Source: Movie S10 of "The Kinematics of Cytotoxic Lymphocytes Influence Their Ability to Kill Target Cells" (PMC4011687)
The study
The authors culture primary mouse skin keratinocytes as targets, add CD8+ cytotoxic T cells from EGFP-expressing mice, and film them by time-lapse microscopy to measure T cell movement, contacts with targets, and cell death.

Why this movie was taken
It shows how the software scores cells. It is the same field as Movie S8, with spots added by software and corrected by hand. Brightfield is merged with fluorescence. Living T cells express EGFP (green); a dye in the medium turns red when caspase-3 is active, a sign of apoptosis. The balls are software marks, not the signal itself: green = EGFP+ T cell (size 7 µm); red = red-positive object of T cell size (7 µm), scored as a dead T cell; purple = large red-positive object (17 µm), the mark reserved for a dead keratinocyte. Single panel, 120 frames. Co-cultures were generally imaged every 12-15 min for about 30 h; the exact interval and the peptide dose here are not stated. Scale bar 50 µm.

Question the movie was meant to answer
How do the T cells behave around the keratinocyte, and which cells, if any, are scored as dead, and when?

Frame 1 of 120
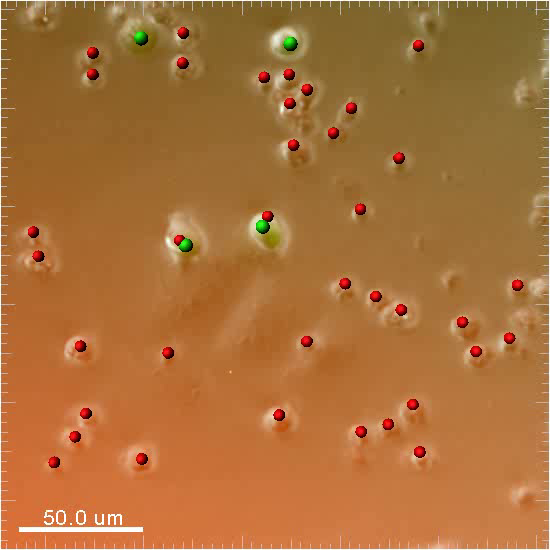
The system is a killing assay between CD8+ cytotoxic T cells and a skin keratinocyte. A CD8+ T cell crawls over its target and samples peptide on MHC class I with its T cell receptor. In other systems, a strong enough match makes it stop, form a synapse and release perforin and granzymes, which drive the target into caspase-3-dependent apoptosis. The film tests whether contact here leads to that outcome, and whether the T cells themselves survive.

At the start, the keratinocyte appears to be alive. It is probably the thin, spread cell whose faint oblique ridges cross the centre, although its borders are hard to trace, and no large-cell death mark sits on it. Four T cells are scored as living. Their bright halos suggest thick, rounded bodies, and EGFP is visible in some of them. Two lie just beside the presumed keratinocyte, but one frame cannot show whether they are engaged with it.

About 35 T-cell-sized objects already carry dead marks, many on small, shrunken bodies. These T cells presumably died before filming, perhaps from culture stress or loss of survival signals, so they are a starting background rather than kills seen here. Two dead marks adjoin the living T cells near the keratinocyte, so overlapping corpses or debris could complicate scoring there.

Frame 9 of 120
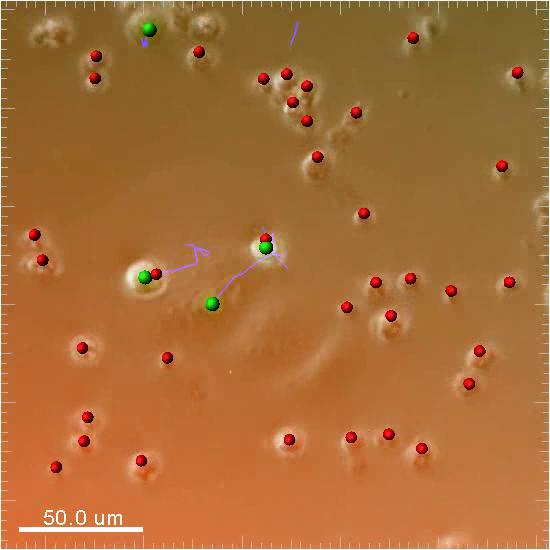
The surviving T cells are now searching the keratinocyte surface, but no killing is scored. A T cell first marked separately beside the right-hand T cell crawls about 30 µm in a nearly straight line onto the presumed keratinocyte. Its weak halo suggests that it flattens as it goes, probably gripping the target and pushing a lamellipodium forward. It may have been hidden against its neighbour at the start; a division is possible, but none is seen. The right-hand T cell only shuffles in place, while the left one first lingers and then moves off about 25 µm. These differences fit brief sampling better than a shared, firm arrest on antigen.

The top-centre T cell is lost from scoring, probably by leaving the field. Dead marks accompany both T cells near the target, but they almost always sit on the same side of the cell, whichever way it moves. A thick, refractile living T cell shades the caspase channel bright on that side and dark on the other, so these marks probably misread cell thickness rather than report caspase-3. The keratinocyte's ridges shift and sharpen, consistent with a living, ruffling cell, and it has no death mark. The dead T cell background stays near 35.

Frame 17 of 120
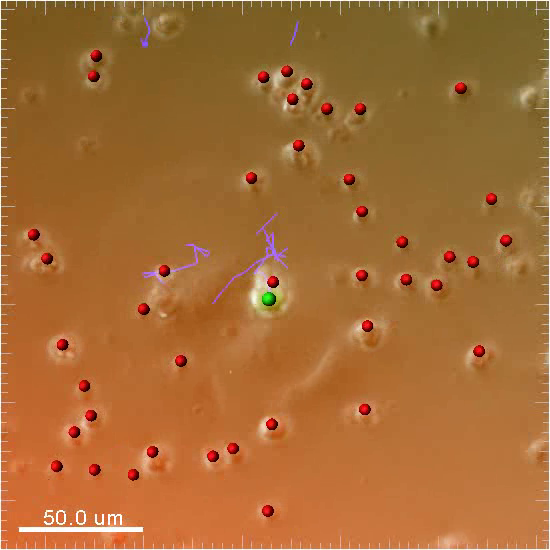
A T cell now appears to die, while its keratinocyte target shows no sign of having been killed. The left T cell, rounded and bright-edged beside the target, abruptly loses its halo, EGFP and living mark between frames 12 and 13 and collapses into a granular body that stays in place. Such sudden loss suggests membrane rupture. Dead marks lie around it both before and after, so caspase-3 activity is possible but not timed by them. Neglect, activation-induced death or injury by another T cell could each explain it.

The crawling T cell turns back and rejoins its right-hand neighbour. The pair shifts and elongates together, then one T cell, tapering behind, settles toward the keratinocyte. Only that cell is still scored: its partner may be hidden in the same bright mass or dead. A dead mark keeps pace with the living cell on its usual side, as optical shading of a thick, intact cell would make it do.

The top T cell leaves the field. Other dead bodies drift as loose corpses would, so the slightly higher count need not mean new deaths. The keratinocyte keeps a reshaped ridge and has no death mark.

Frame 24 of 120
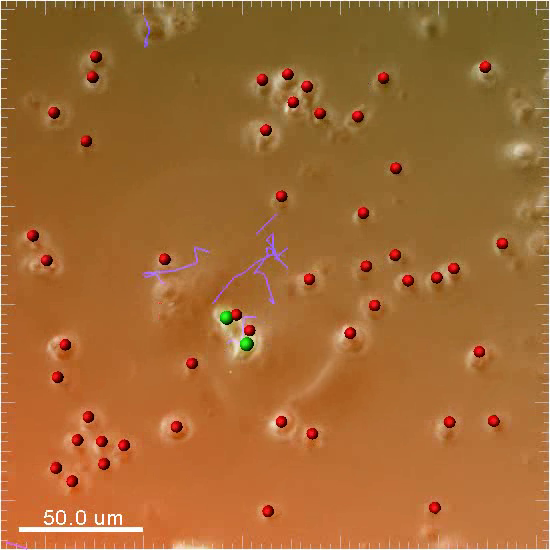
The two surviving T cells stay together and migrate across the presumed keratinocyte, and neither they nor the target appears to be dying. The partner missing from the last note was most likely hidden rather than dead: two living marks appear briefly within one bright mass, merge into one, then reappear about 13 µm apart. A division would also give two cells, but no mitotic rounding and splitting is clear.

The pair moves roughly 20 µm, alternating between compact and elongated shapes, and EGFP fans out beside the bright body as a T cell spreads, probably extending a lamellipodium. This continued crawling suggests that they scan without a long-lived synapse. A second dead mark now travels beside the pair, so each T cell has one close by; since both keep EGFP, keep moving and carry the mark on the same side, shading from their thick bodies explains it better than death.

The keratinocyte keeps its gently reshaping ridge and has no death mark. The collapsed left T cell fades further without recovering, consistent with death. Loose corpses drift, raising the dead count to the high forties without visible new deaths.

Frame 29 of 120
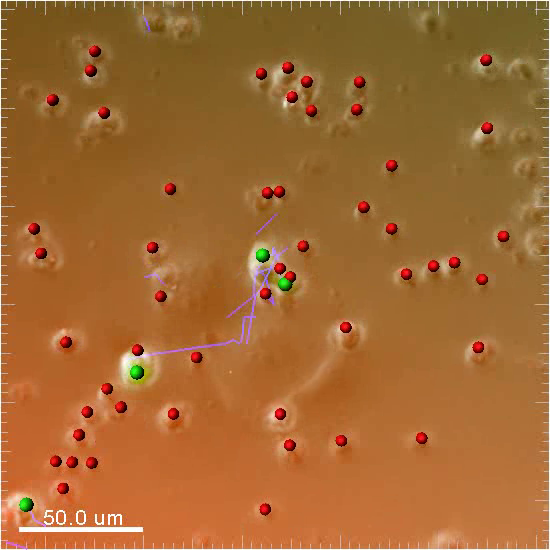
Fresh CD8+ T cells now join the search, so the assay has four living T cells but still no scored kill. A newcomer, EGFP-bright at its front and tapering behind, passes below the presumed keratinocyte and then turns to its lower left, covering about 60 µm in one frame step. This polarised shape and speed fit fast, weakly adherent migration. It then rounds up and nearly stops, perhaps pausing or engaging antigen, but no synapse is resolved. Its track joins it to the old pair, probably a linking error, since both pair members remain together. Another T cell enters at the lower-left corner.

The pair turns back about 25 µm, first compact, then about 15 µm apart, which again favours mobile scanning over stable arrest. Dead marks crowd all three T cells near the target, yet the cells keep bright, intact bodies. Some of these marks sit on separate corpses, and the rest on the cells' usual shaded side, so none of them shows a dying T cell. The keratinocyte's ridge persists without a death mark, and the dead background, near fifty, mainly drifts.

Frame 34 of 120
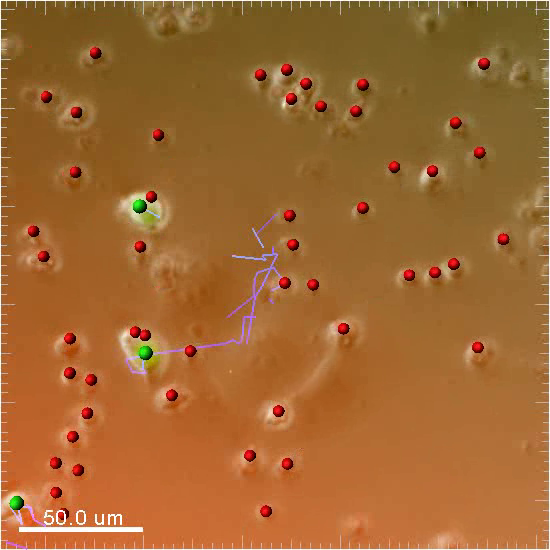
The T cells now show two behaviours: the pair migrates again, while the newcomer stays put, and neither produces a scored kill. The pair first stretches toward the top, then turns and stretches sideways before heading left past the granular remains of the dead T cell. It ends nearly 60 µm from where it began, most of that covered in one late burst, and rounds into a compact, teardrop-shaped body. Living marks fall from four to three because only one remains here. The partner may be hidden again, since no newly collapsed body is left behind, but its survival is unproven.

The newcomer stays within about 10 µm and changes from round to elongated, with most EGFP at one end. Its dwelling could reflect antigen contact or weak motility; no synapse is resolved. Dead marks beside these motile, EGFP-bright cells vary in number, as expected if they follow each cell's thickness and passing corpses rather than its death.

The presumed keratinocyte keeps its curved ridge and has no death mark. The dead background remains near fifty.

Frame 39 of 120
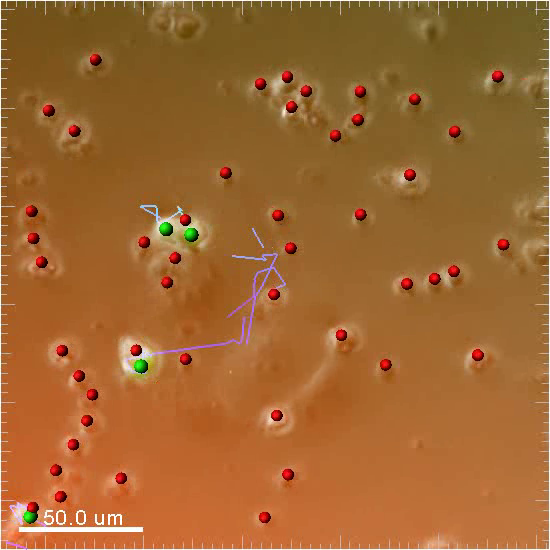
The T cell pair stops its fast run and loiters as two living cells, still without a scored kill. Two living marks return within the compact body right after it had scored as one, then separate to about 10 µm, so the partner was most likely hidden, as before. Together the T cells round up, stretch lengthwise and spread sideways, travelling back only about 20 µm toward the granular dead T cell. These shape changes show active motility; the slowdown could reflect T cell–T cell adhesion or interest in the debris as easily as antigen contact.

The newcomer holds its place, tapered, with EGFP still concentrated at one end, while the lower-left T cell shuffles locally. Dead marks now come and go over the old remains, consistent with the death inferred earlier, though drifting debris may contribute. The presumed keratinocyte's ridge persists between two almost stationary dead bodies, perhaps stuck to it. It has no death mark, and dead T cells remain in the high forties.

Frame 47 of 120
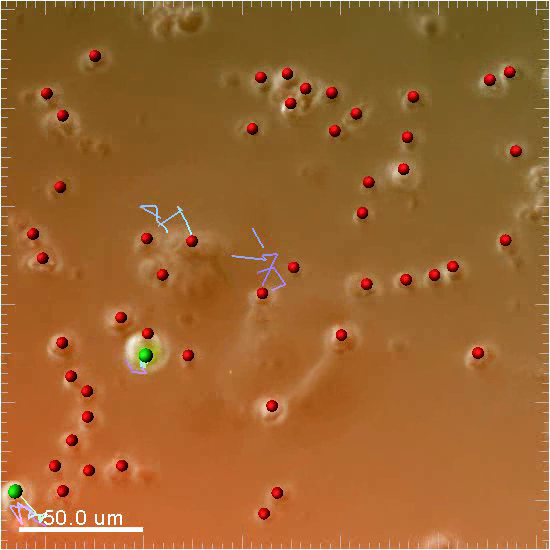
The two paired T cells now appear to die together, without their keratinocyte target being scored as dead. Within one frame step after the last note, the pair loses its bright halo, EGFP and both living marks, leaving a smeared, granular ghost of about the same size in the same place that does not recover. Such sudden EGFP loss suggests membrane rupture and leakage of cytosolic protein, and the ghost argues against departure. Dead marks come and go around the mass, but the caspase channel shows at most a faint new signal there, so a lytic death is as well supported as apoptosis. The marks that rode beside the pair need not have been a warning, since living, thick T cells attract them. Mutual killing, activation-induced death or culture stress could all explain the loss.

The newcomer stays within about 10 µm and rounds up with EGFP intact, so it still looks alive despite a persistent dead mark. The lower-left T cell shuffles, then steps about 15 µm. The presumed keratinocyte keeps its ridge.

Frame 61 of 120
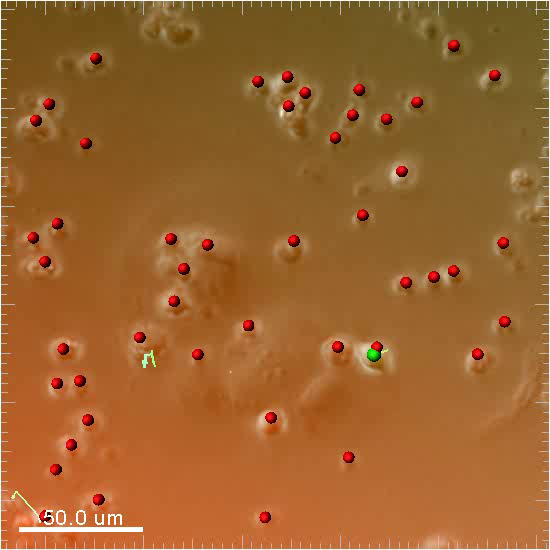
The newcomer T cell now appears to die without a scored kill, leaving the keratinocyte to a fresh searcher. It first elongates and shifts locally, still rich in EGFP. Then, between frames 53 and 54, it abruptly loses its halo, EGFP and living mark, leaving a granular remnant in place that does not recover. Like the pair's loss, this suggests membrane rupture. A dead mark lies on the remains, so late caspase-3 activity is possible, but no clear rise in its signal follows the collapse. The lower-left T cell is also lost from scoring after frame 52, when it lies at the edge of the field; it may have left or died.

By frame 58 a fresh, EGFP-positive T cell enters from the right, stretched out as it migrates at 59. It then comes about 35-40 µm closer in one frame step and is scored as living at 60. By 61 it sits bent beside a dead body at the ridge's upper end. It slows there, perhaps sampling the target. The ridge reshapes, perhaps through continued ruffling, without a keratinocyte death mark.

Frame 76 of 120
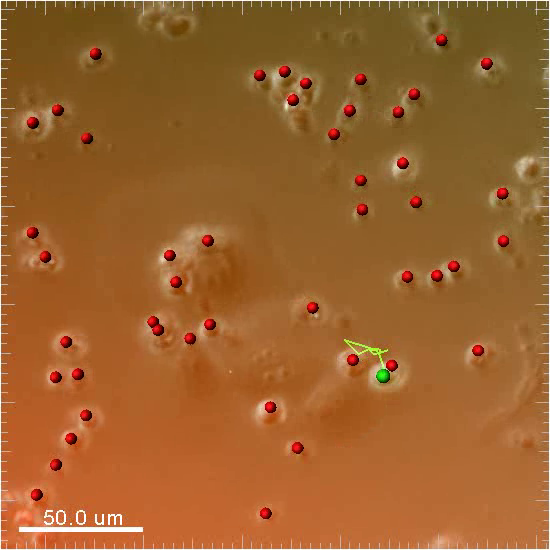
The last scored T cell changes from searching to dwelling, still without a scored kill. It first crawls about 15 µm toward the ridge's upper end, turns back almost at once, then settles roughly 10 µm to the side. From about frame 71 it hardly moves and becomes compact and rounded, with a bright halo. This could be an antigen-induced stop at the keratinocyte's edge, but weak adhesion or failing health would look similar, and no synapse is resolved.

A dead mark stays beside the T cell, always on the same side, where a thick living cell shades the caspase channel; with EGFP and halo intact, the cell itself gives no sign of dying. The separate dead body at the ridge shifts several micrometres, perhaps nudged by the T cell or carried on the target's surface.

The keratinocyte's ridge softens, probably through slow ruffling or spreading, and a flat nucleus with nucleolus-like spots shows in the spread cell. There is no shrinkage or large-cell death mark. Dead T cells remain near 47, with no clear new death.

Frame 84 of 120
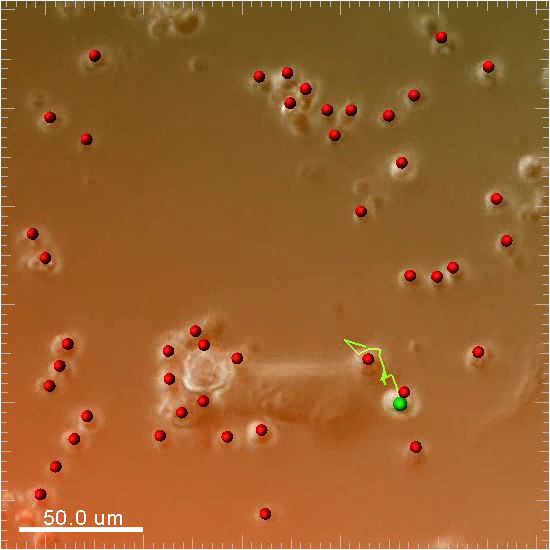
The keratinocyte now contracts abruptly, the first strong sign that the target itself is in trouble, though it is not scored as dead. Until frame 80 it stays spread; at 81 its upper-left region starts to pull in. By 83 that region has withdrawn about 40 µm, leaving a rounded, bright-edged body nearly 20 µm wide and a straight, taut ridge running toward the T cell. The flat part keeps its nucleus, so mitotic rounding is unlikely: the rounded body is either this cell's recoiled rear or a second keratinocyte lying against it. Loss of adhesion with actomyosin contraction probably drives the recoil. Early apoptosis fits, but detachment from stress remains possible; caspase signal is not yet raised beyond that of the gathered corpses, and no large-cell death mark appears.

Nearby dead T cells travel with the retreating region, so many were probably stuck to its surface. The granular mass earlier called T cell remains probably included the keratinocyte's own thick body.

The living T cell stays rounded and almost still until 81, then shifts about 13 µm away along the far edge. Its long dwelling, roughly twenty frames before the collapse, permits a delayed hit, but no synapse or lytic release is visible.

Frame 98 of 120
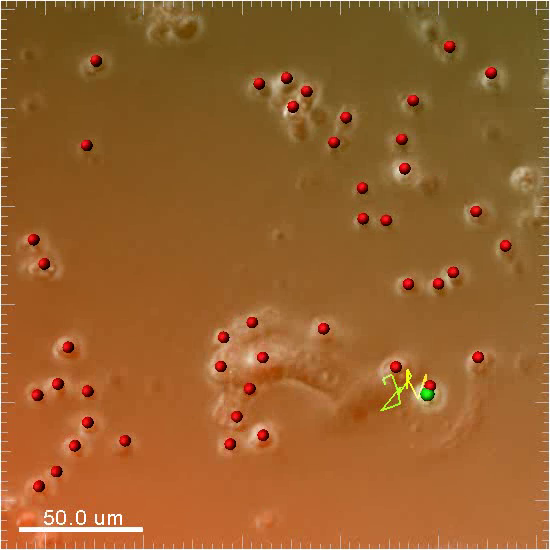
The contracted part of the keratinocyte now turns caspase-3-positive, so the sudden recoil looks like the start of target death. The rounded body loses its bright edge in one step, between frames 85 and 86, and stays dull. In this field's caspase channel, a signal then builds at the same place, about 16 by 10 µm by frame 90 and 20 by 12 µm by 98. T-cell death marks there stay near ten, and the signal lies between the small corpses, so it probably belongs to the keratinocyte rather than to more dead T cells. No large-cell death mark is placed on it.

The rest of the target lies flat with a smooth oval nucleus holding nucleolus-like spots, and this part gives no clear caspase signal. Death is therefore local or early in one cell, or it involves a second keratinocyte lying against the nucleated one. The trailing side is drawn about 20 µm toward the T cell with its attached dead T cells, the nucleus shifts the same way and the lower border bows inward, probably under actomyosin tension between remaining adhesions.

The T cell stays rounded and jitters within about 20 µm of this far region. Its contact precedes and accompanies the change, but no synapse or granule release is visible. Dead T cell marks remain in the mid-forties.

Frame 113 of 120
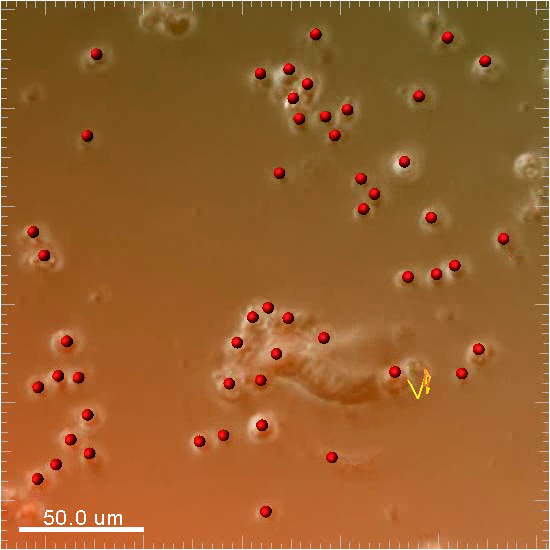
The last scored T cell now appears to die beside its target, while the keratinocyte's own death signal keeps growing. The T cell stays rounded and jitters within roughly 10 µm until its bright halo dulls at frame 107. Between 109 and 110 its EGFP and living mark vanish, leaving a small, dull, granular remnant. Membrane failure would explain this, but the cause is unclear. Its companion dead mark drops out at 107, just as the halo dulls, which fits a mark set by the thickness of a living cell, and none sits on the remnant.

The keratinocyte meanwhile draws itself together. Its far curved margin retreats and by about 106-108 is left as a thin, stationary trace, possibly retraction fibres, while the lower border changes from an inward arc to a thick outward bulge. The nucleus, still clear near 106, becomes hard to trace. Some dead bodies are left behind at the lower left. In the caspase channel the trailing mass reaches roughly 25-30 µm by 15 µm, far larger than a T cell and still with no more T-cell marks on it than before. Apoptosis with actomyosin contraction and loss of adhesion explains these changes best, although the bulging part stays caspase-dark and no large-cell death mark appears.

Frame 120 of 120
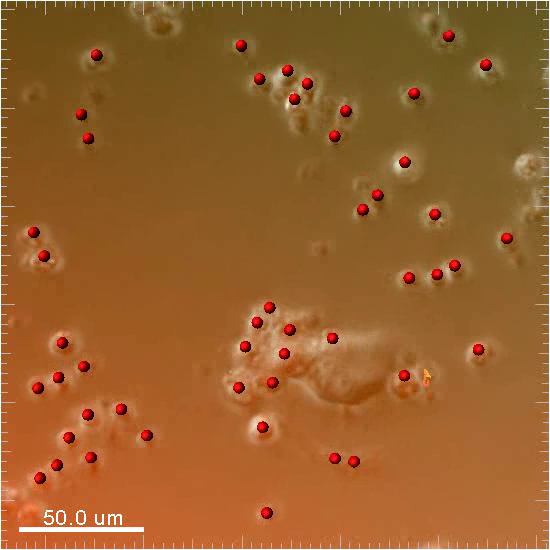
The keratinocyte ends the film contracted, misshapen and partly caspase-3-positive, so both it and the last T cell that dwelt on it appear to be dying or dead. In the caspase channel of this field, the broad signal over its trailing mass is now nearly twice that during the recoil, while a single corpse at the far end brightens by only about a fifth. The mass holds roughly the same number of T-cell marks, so more corpses do not explain the gain.

Its thick bulge fills out into a rounded lobe about 30 µm wide, and most attached dead bodies, including the one at the far end, shift 3-5 µm toward the last T cell's remains. The lobe stays caspase-dark, and no blebbing or fully rounded body is seen. Death may be incomplete, or the positive mass may be a second keratinocyte beside a survivor.

The last T cell does not recover: its granular remnant stays by the keratinocyte and no living mark returns. Dead T cells stay near fifty, mostly as drifting corpses. No large-cell death mark is ever placed, so the scoring never records a target death. Its small marks may have divided the large signal among the T cells stuck to it. The order of events, long T cell contact, recoil, then caspase-3, fits a T cell kill but does not prove one.

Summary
CD8+ T cells crawl over target cells and test peptide on MHC class I. In other systems, a strong match triggers granule release and target apoptosis. Frame times are not given; typical sampling would make the film roughly 24-30 h.

Four T cells are scored as living at frame 1. The left one collapses between frames 12 and 13. Two others migrate together across the keratinocyte, alternately stretching and rounding, until both collapse between 39 and 40. A newcomer covers about 60 µm in one step near frame 26, lingers, and is lost between 53 and 54. A last T cell enters at 58, dwells at the keratinocyte's far end for about 50 frames (roughly 10-12 h at typical sampling), and is lost between 109 and 110.

The keratinocyte stays spread until frame 81 and contracts sharply by 83. At 86 its rounded part loses its bright edge, and a keratinocyte-sized caspase-3 signal then grows there to the end. The nucleated remainder flattens, then draws into a misshapen lobe.

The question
T cells mostly scan, pair up or dwell; no synapse is resolved. About 35 to 50 small objects carry dead marks throughout, most already at frame 1. The five T cell losses are abrupt and leave granular ghosts in place, so rupture fits better than departure. Dead marks do not time these deaths: they sit on the same side of living T cells in 128 of 132 sightings, where thick, refractile cells shade the caspase channel.

No large-cell mark is placed in any of the 120 frames, so by the marks no keratinocyte dies. The caspase channel of the same field says otherwise: from frame 86 a large positive object forms, while T-cell marks on it stay near ten. The authors describe this field as one in which an attached T cell and its target both die. In a related assay, caspase-positive objects over 12 µm count as keratinocyte deaths, and fewer than 7% of keratinocytes die in 30 h without T cells or peptide (PMC5814191). The kill is therefore probable, but the T cell's hit itself is not seen, and the nucleated lobe stays caspase-dark.

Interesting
1. The target recoils (81-83) about 20 frames after the last T cell arrives, and its caspase-3 signal rises only from about 86. The order is clear; the cause is not. Calcium and membrane-damage reporters, with perforin-deficient T cells or no peptide as controls, would show whether a hit precedes the recoil. A nuclear label would tell one dying cell from two keratinocytes, one dead and one surviving.

2. Dead T cells cluster on the keratinocyte and travel with it (frames 82-120). I am fairly confident that they are attached; engulfment is a guess. They may also explain why the scoring missed the large signal. Confocal imaging with a membrane label and a pH-sensitive corpse dye would tell surface sticking from uptake, and blocking phosphatidylserine would test recognition.

3. Two T cells stay together for many frames and collapse in the same step, leaving a ghost of about the same size. Shared death is well supported; its cause is open. Adhesion, sister cells or mutual killing could explain it. Faster imaging with two-colour T cells, LFA-1 blockade and separate caspase and membrane-rupture dyes would test this.

